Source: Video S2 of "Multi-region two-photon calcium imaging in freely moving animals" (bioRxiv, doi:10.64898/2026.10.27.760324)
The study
The authors build a 1.1-g head-mounted two-photon microscope, MINI2P-II, and test it in freely moving mice and zebra finches, including with two microscopes on one animal.

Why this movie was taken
It is part of the test of two microscopes during vigorous movement. An adult male mouse (Camk2a-tTA; tetO-GCaMP6s) carries one over each primary motor cortex. Excitatory neurons express the calcium sensor GCaMP6s (shown in grey, brighter when calcium rises); each view is a single plane in layer II. The 50-cm box holds a 22-cm tower with one ladder face and food placed on top. Top left: brain map of the two sites; top middle: left motor cortex (FOV1); top right: right motor cortex (FOV2). By the on-screen labels, bottom left is the side camera and bottom right the top camera (the written caption swaps these). 7.5 frames per second, replayed at 3×, 3-frame running average; printed clock in seconds; no scale bar. The upper panels are black in the last frame.

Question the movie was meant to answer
Can cells be imaged on both sides while the mouse moves and climbs, and how do image stability and cell brightness relate to what it is doing?

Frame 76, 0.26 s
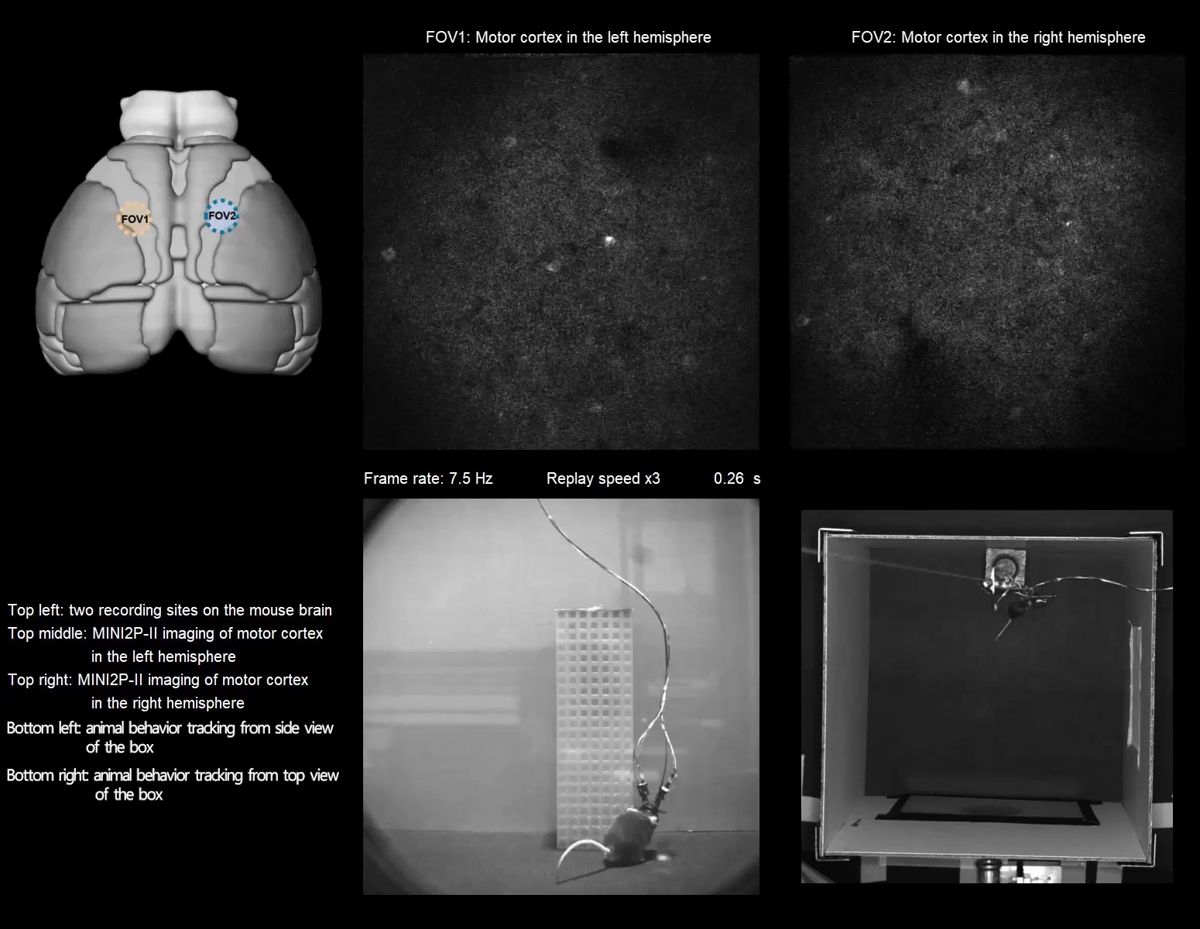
The two primary motor cortices of this mouse are being read out together while it is free to walk and climb. Layer II excitatory neurons combine input from sensory cortex, other motor areas, thalamus and, through the corpus callosum, the opposite hemisphere, and they strongly drive the layer V cells that project to brainstem and spinal cord. Each hemisphere mainly influences the opposite limbs, so a climb with alternating grips should call on both sides. When a neuron fires, calcium enters through voltage-gated channels and GCaMP6s brightens; known decay times of around a second or more mean it reports bursts of spiking, not single steps. The experiment asks whether the same cells stay in view during vigorous movement and whether their activity follows behaviour.

At the start the mouse is on the floor at the foot of the tower, not yet climbing. Both populations are mostly quiet: one soma in left cortex is clearly bright, with a few dimmer neighbours, while right cortex shows only a few faint cells and one small bright spot over dim neuropil. Such sparse activity is typical of superficial cortex. The dark patches are probably shadows of surface vessels, and useful landmarks for judging whether the displayed image stays aligned, which need not equal the raw movement of the brain. Calling a cell anterior or medial assumes that each view is turned like the brain map.

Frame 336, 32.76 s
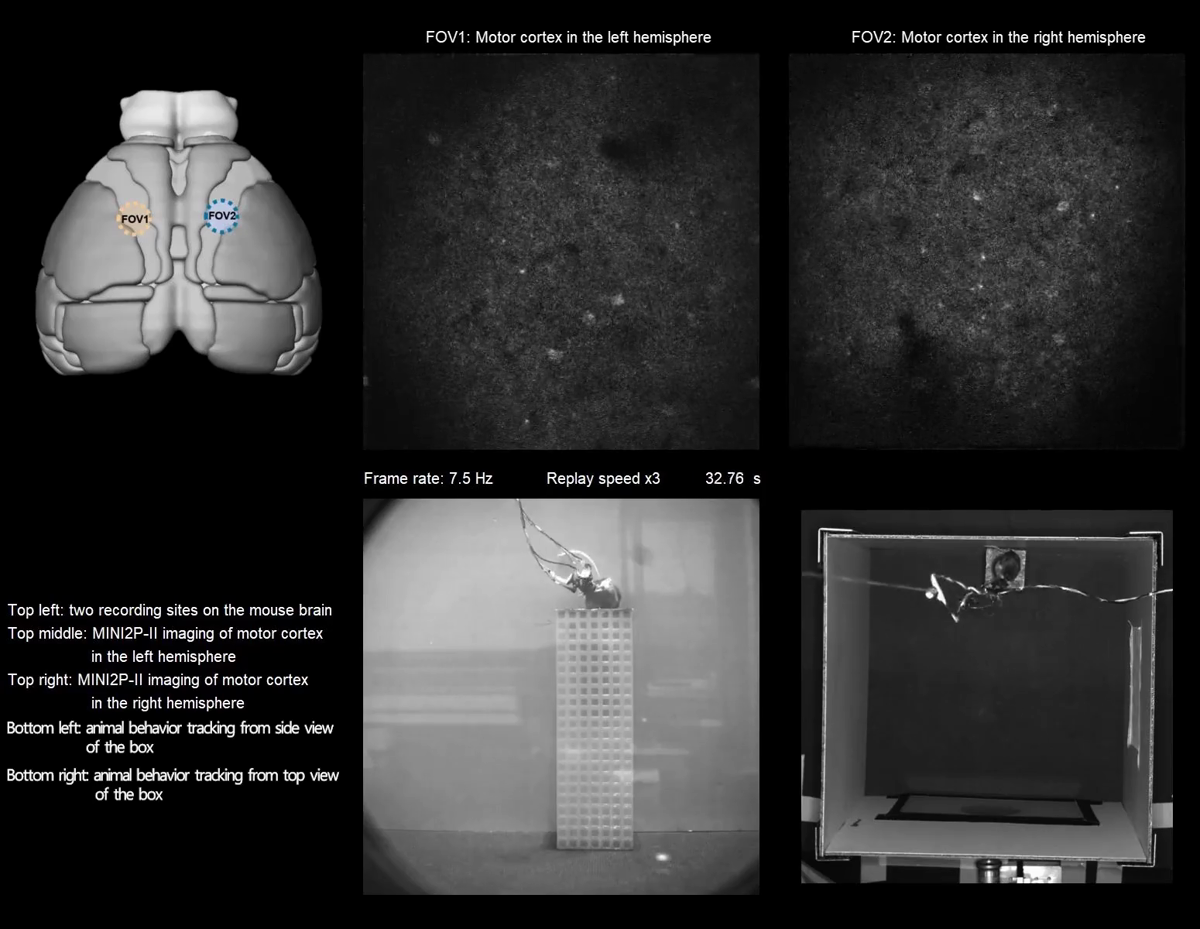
The right motor cortex fires broadly through the first climb, while the left stays near its usual level until the mouse is on top. The mouse first rears several times at the foot of the tower, around 2, 4, 9 and 11-13 s, and scattered neurons on both sides already brighten during these rears, so climbing is not needed to drive them. It leaves the floor at about 13.5 s, is halfway up by 16 s, reaches over the top edge by 22 s and is on top by 24 s. On the ladder about twice as many right as left neurons are raised above their own baselines, and one central right neuron stays bright from about 19 to 24 s. By 27 s, on top, both sides are active with largely different cells. By 32.76 s only modestly bright cells and small puncta remain.

This turnover suggests that different sets of neurons serve rearing, climbing and settling on the platform, probably through limb, postural and sensory input, with arousal or food handling as alternatives. One climb cannot separate these.

The image stays steady to a fraction of a pixel through the climb, which lets the same cells be followed. It may have been aligned before display, so it does not show how much the brain moved, and a slight focus shift could still change single-cell brightness.

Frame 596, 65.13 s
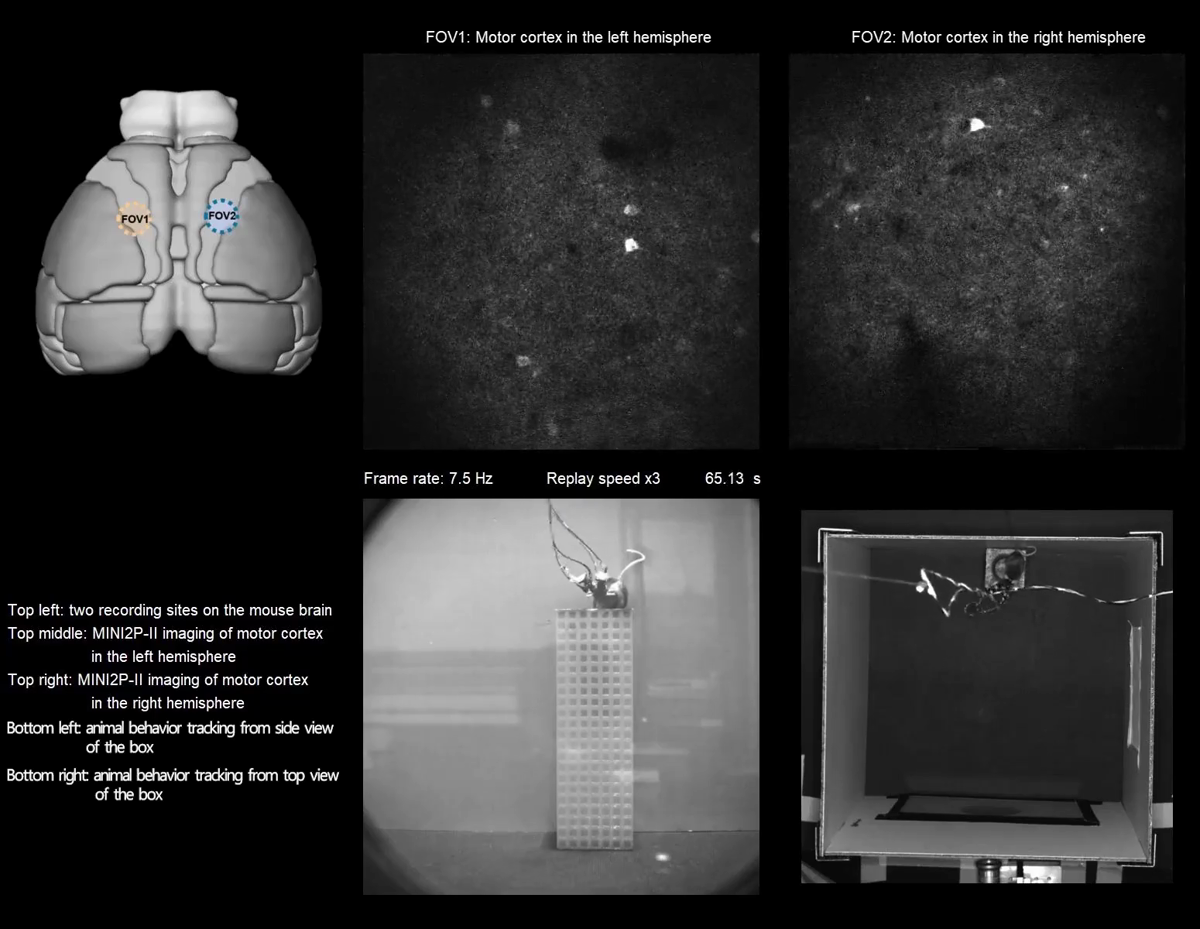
The motor cortices stay active without climbing: the mouse remains on top of the tower, mostly crouched with changes in orientation, while small sets of layer II neurons take turns firing and some of them return repeatedly. Several right-hemisphere cells were bright at 38 s, and a left-hemisphere group including one very bright soma at 49 s; different cells dominate now. That very bright left soma had already been bright from about 38 to 43 s, so it is a returning cell. The quietness noted at 32.76 s was a lull, not a lasting drop after the climb.

One anterior right-hemisphere neuron, already bright on arrival at the top (about 25-29 s), is bright again from about 40 to 47 s, 51 to 55 s and 59 s onward, and falls to background in between, around 49 and 57 s. GCaMP6s decays within these gaps, so the cell probably fired separate runs of spikes lasting several seconds. The brightest left neuron now was already modestly active at 60 s. Handling and eating the food is a plausible cause, through forelimb and sensory input, but posture or arousal could also contribute.

Individual cells brighten and dim while neighbours stay unchanged, which favours calcium activity over brain movement.

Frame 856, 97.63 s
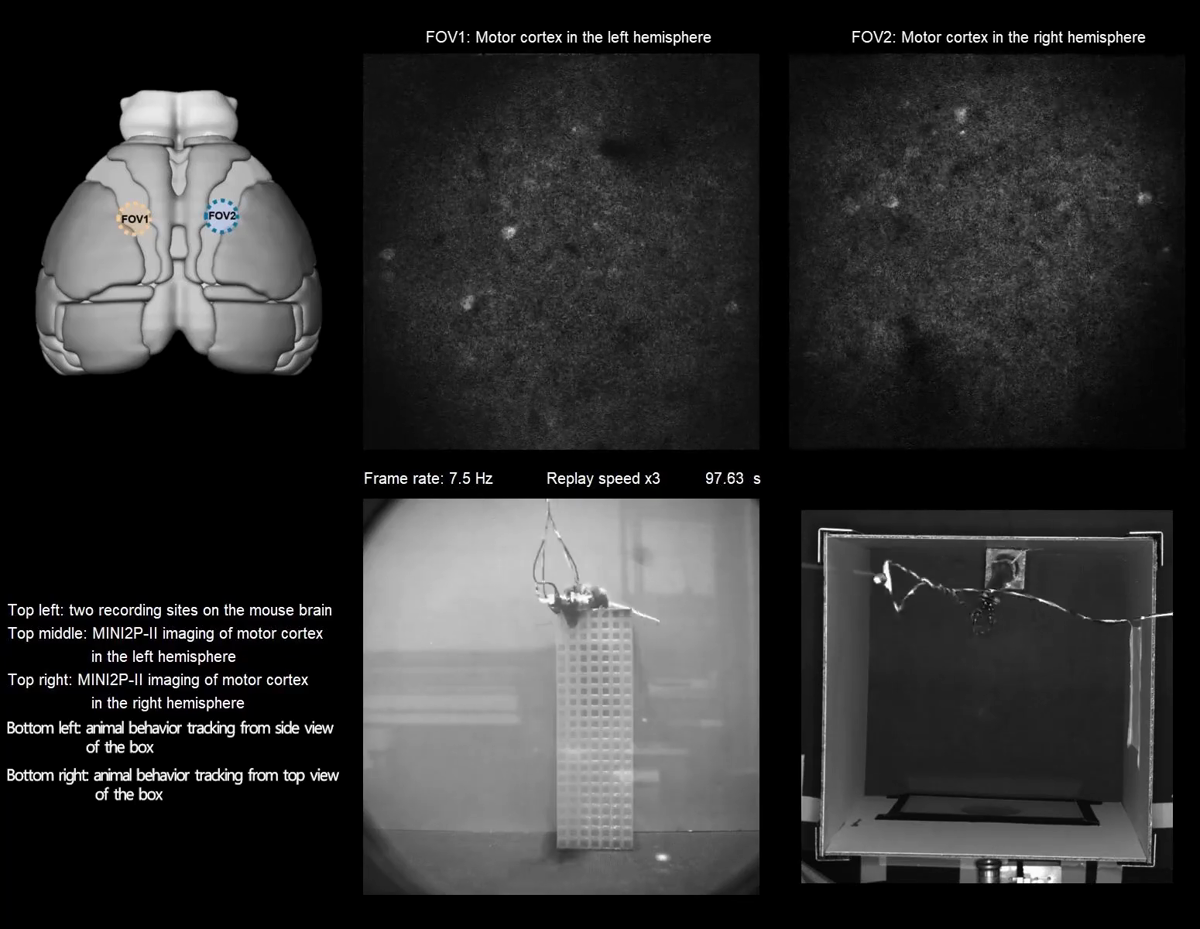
The motor cortices change their leading cells as the mouse shifts from crouching to leaning over the tower edges. Crouched at 71 s, somata are bright on both sides, including the left neuron seen at 38 and 49 s, and the anterior right neuron keeps firing until about 80 s. Both then fall silent as the mouse reaches head-first over one edge at 81 s; they return when it crouches again at about 84 s, with a short burst on both sides, then drop out once it starts stretching over the opposite edge at 87 s.

During the leans activity is sparse, with a right-sided burst around 88 s, but other neurons come forward. One medial right neuron is bright at 81 s, again at 88 s, and once more from about 95 s to now. One lateral left neuron is bright around 82-83 s and from about 92 s to now. The leans are over opposite edges, so the recruitment does not depend on one direction.

This repetition suggests that some neurons follow the extended, edge-searching posture and others the crouch. Forelimb loading, neck extension, balance or looking down could each be the drive, and crouching probably includes eating. A few repeats in one mouse do not establish tuning. Cells changing in opposite directions argue against a simple change of focus.

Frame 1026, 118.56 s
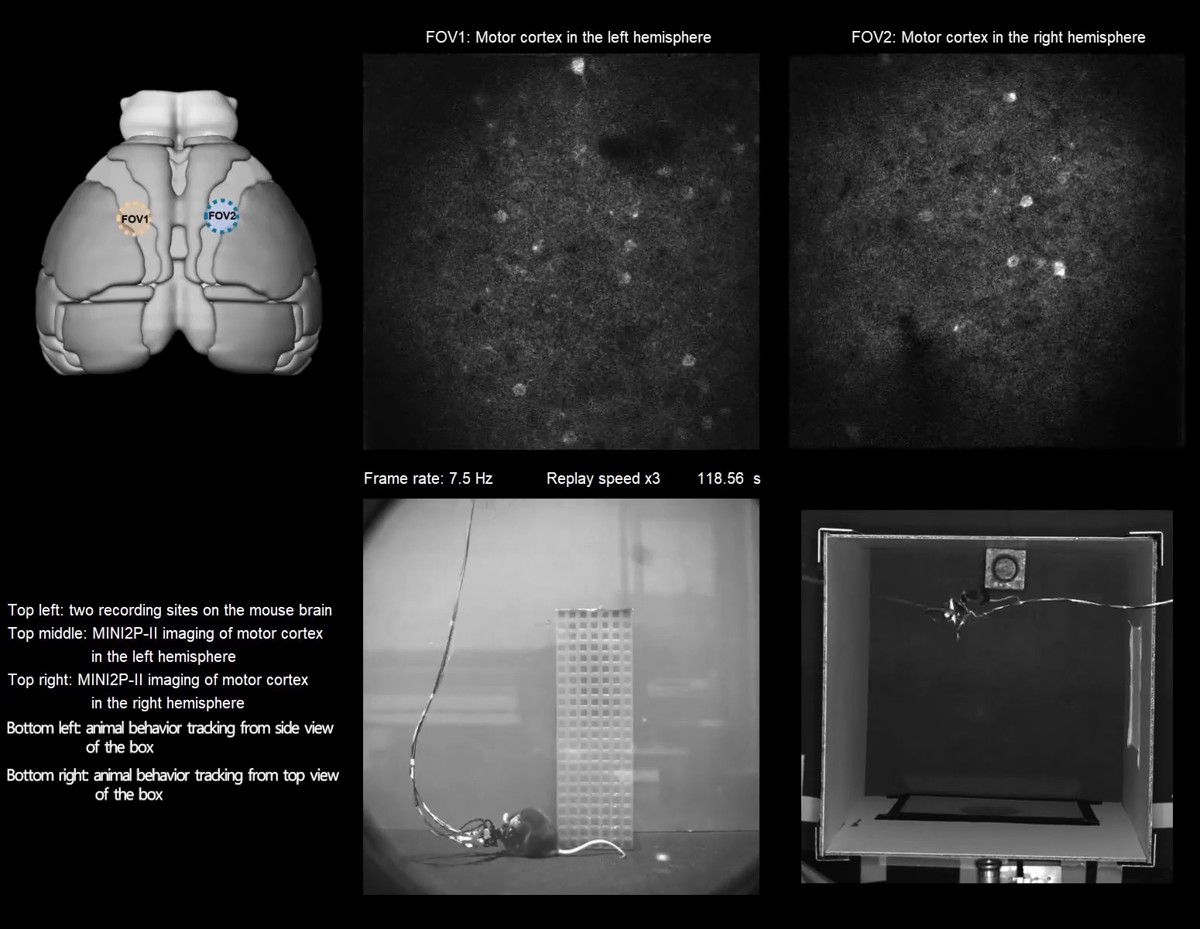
The mouse searches the tower edges and then leaves head-first, and its right motor cortex fires a broad burst before the body commits to the ladder. Individual left neurons stay bright during the search; right cortex has a short burst at 100 s, when the mouse faces the ladder edge, and is quieter at 101 and 104 s. From about 106.6 s, while the head dips over one edge after another, bright right somata accumulate, and the burst peaks at about 108-109 s, with left cortex more moderately active. Only at about 110 s does the body tip over the ladder edge. The central right neuron of the first climb takes part from 108 to 111 s.

The burst begins some seconds before head-down support, so braking with the forelimbs cannot be its only cause. Reaching down, shifting weight at the edge, preparing to descend or arousal could each contribute, and the right-sided bias may reflect unequal limb use or which cells were sampled. Some right cells are still bright at 111 s, head-down on the ladder.

The mouse is on the floor by 114 s with both sides sparse, yet fresh sets light up by 116-118.56 s as it moves away. The right view's fine dark texture briefly matches its usual pattern less well around 110-111 s, so a small focus shift during the tip-over cannot be excluded.

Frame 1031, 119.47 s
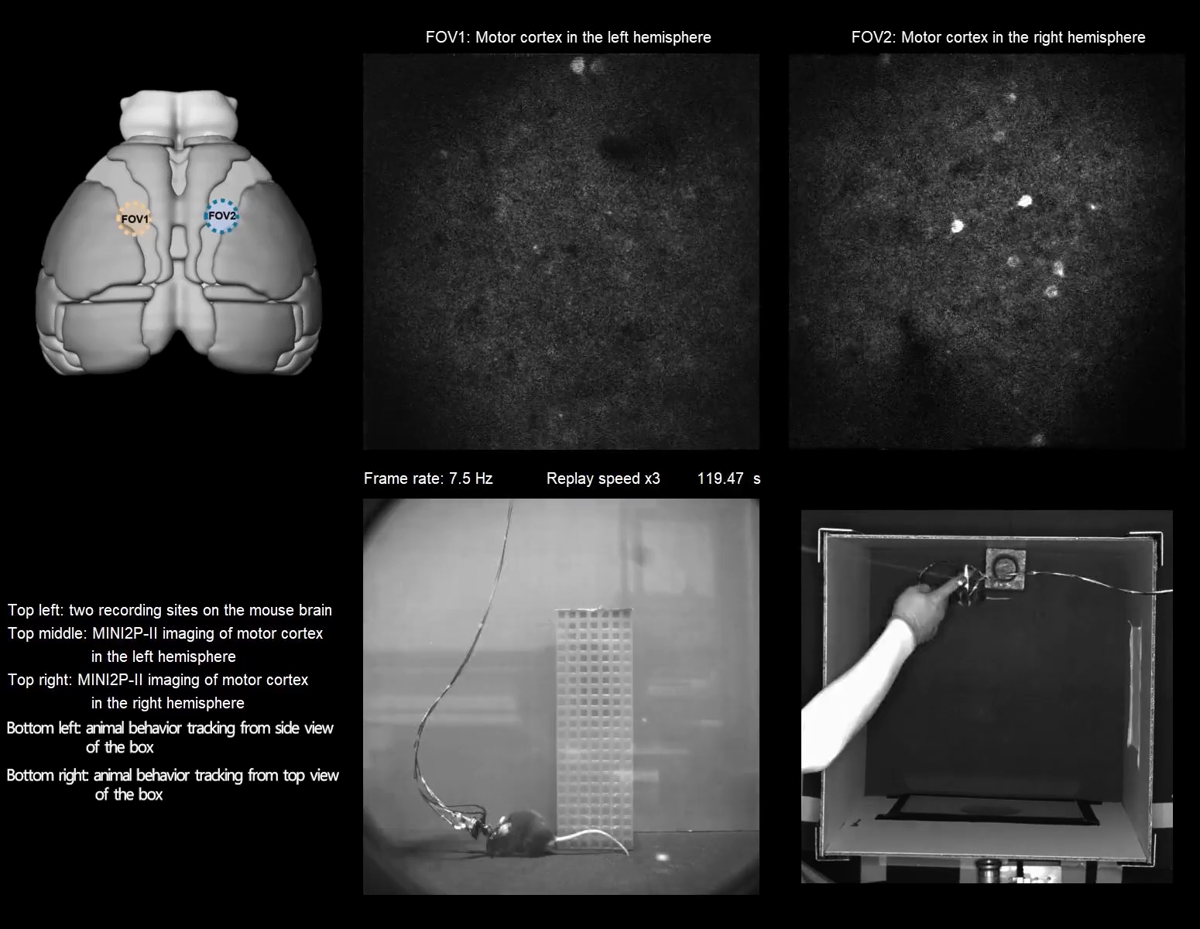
The active ensembles split between the hemispheres in under a second: left motor cortex falls nearly quiet while right cortex recruits new neurons. Most scattered left somata have already faded by 119.08 s, leaving mainly an anterior cell and a neighbour that has brightened. On the right, one central neuron grows brighter, others dim, and a soma unremarkable at 119.08 s is among the brightest by 119.47 s, probably after a burst of spikes.

The mouse stays by the foot of the tower but turns its head and shifts posture, and an experimenter's hand comes in over it. The left fading begins while the hand is only at the box edge, so being reached for is not needed to explain it. The new right-sided firing could reflect the turn, arousal or sensory input from the hand; one event cannot separate these.

The shared left dimming is fast for GCaMP6s decay, so a small focus shift may contribute, although the vessel shadow holds position.

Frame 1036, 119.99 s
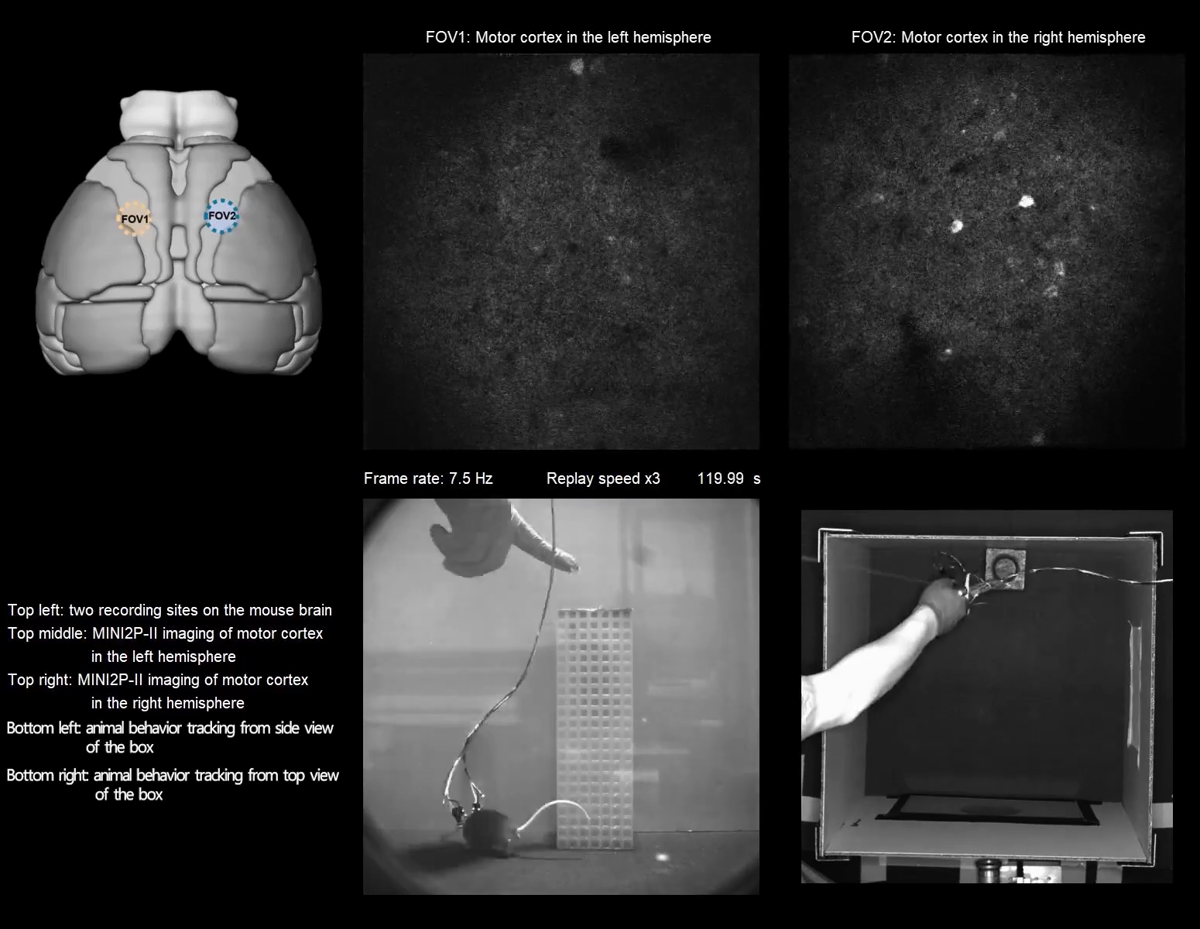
The right motor cortex moves from recruiting cells to holding on to a few, while the left stays nearly quiet. The two brightest right somata persist. GCaMP6s decay could carry much of that glow over half a second, so it does not prove continued firing. Several other right neurons dim, including the lateral pair, so their bursts have probably ended. A small spot beside the posterior vessel shadow newly brightens, probably one cell or process becoming active. On the left, the anterior neuron remains visible but its neighbour fades.

The mouse has shifted away from the tower, with its head raised and its tail arched off the floor, perhaps for balance or from alertness. The side view places the hand above tower height, near the tether, so the earlier overhead overlap was not contact. Any response to it would therefore come through sight, sound or tether pull rather than touch on the body; the posture change is an equally good explanation. Both vessel shadows keep their places during this turn.

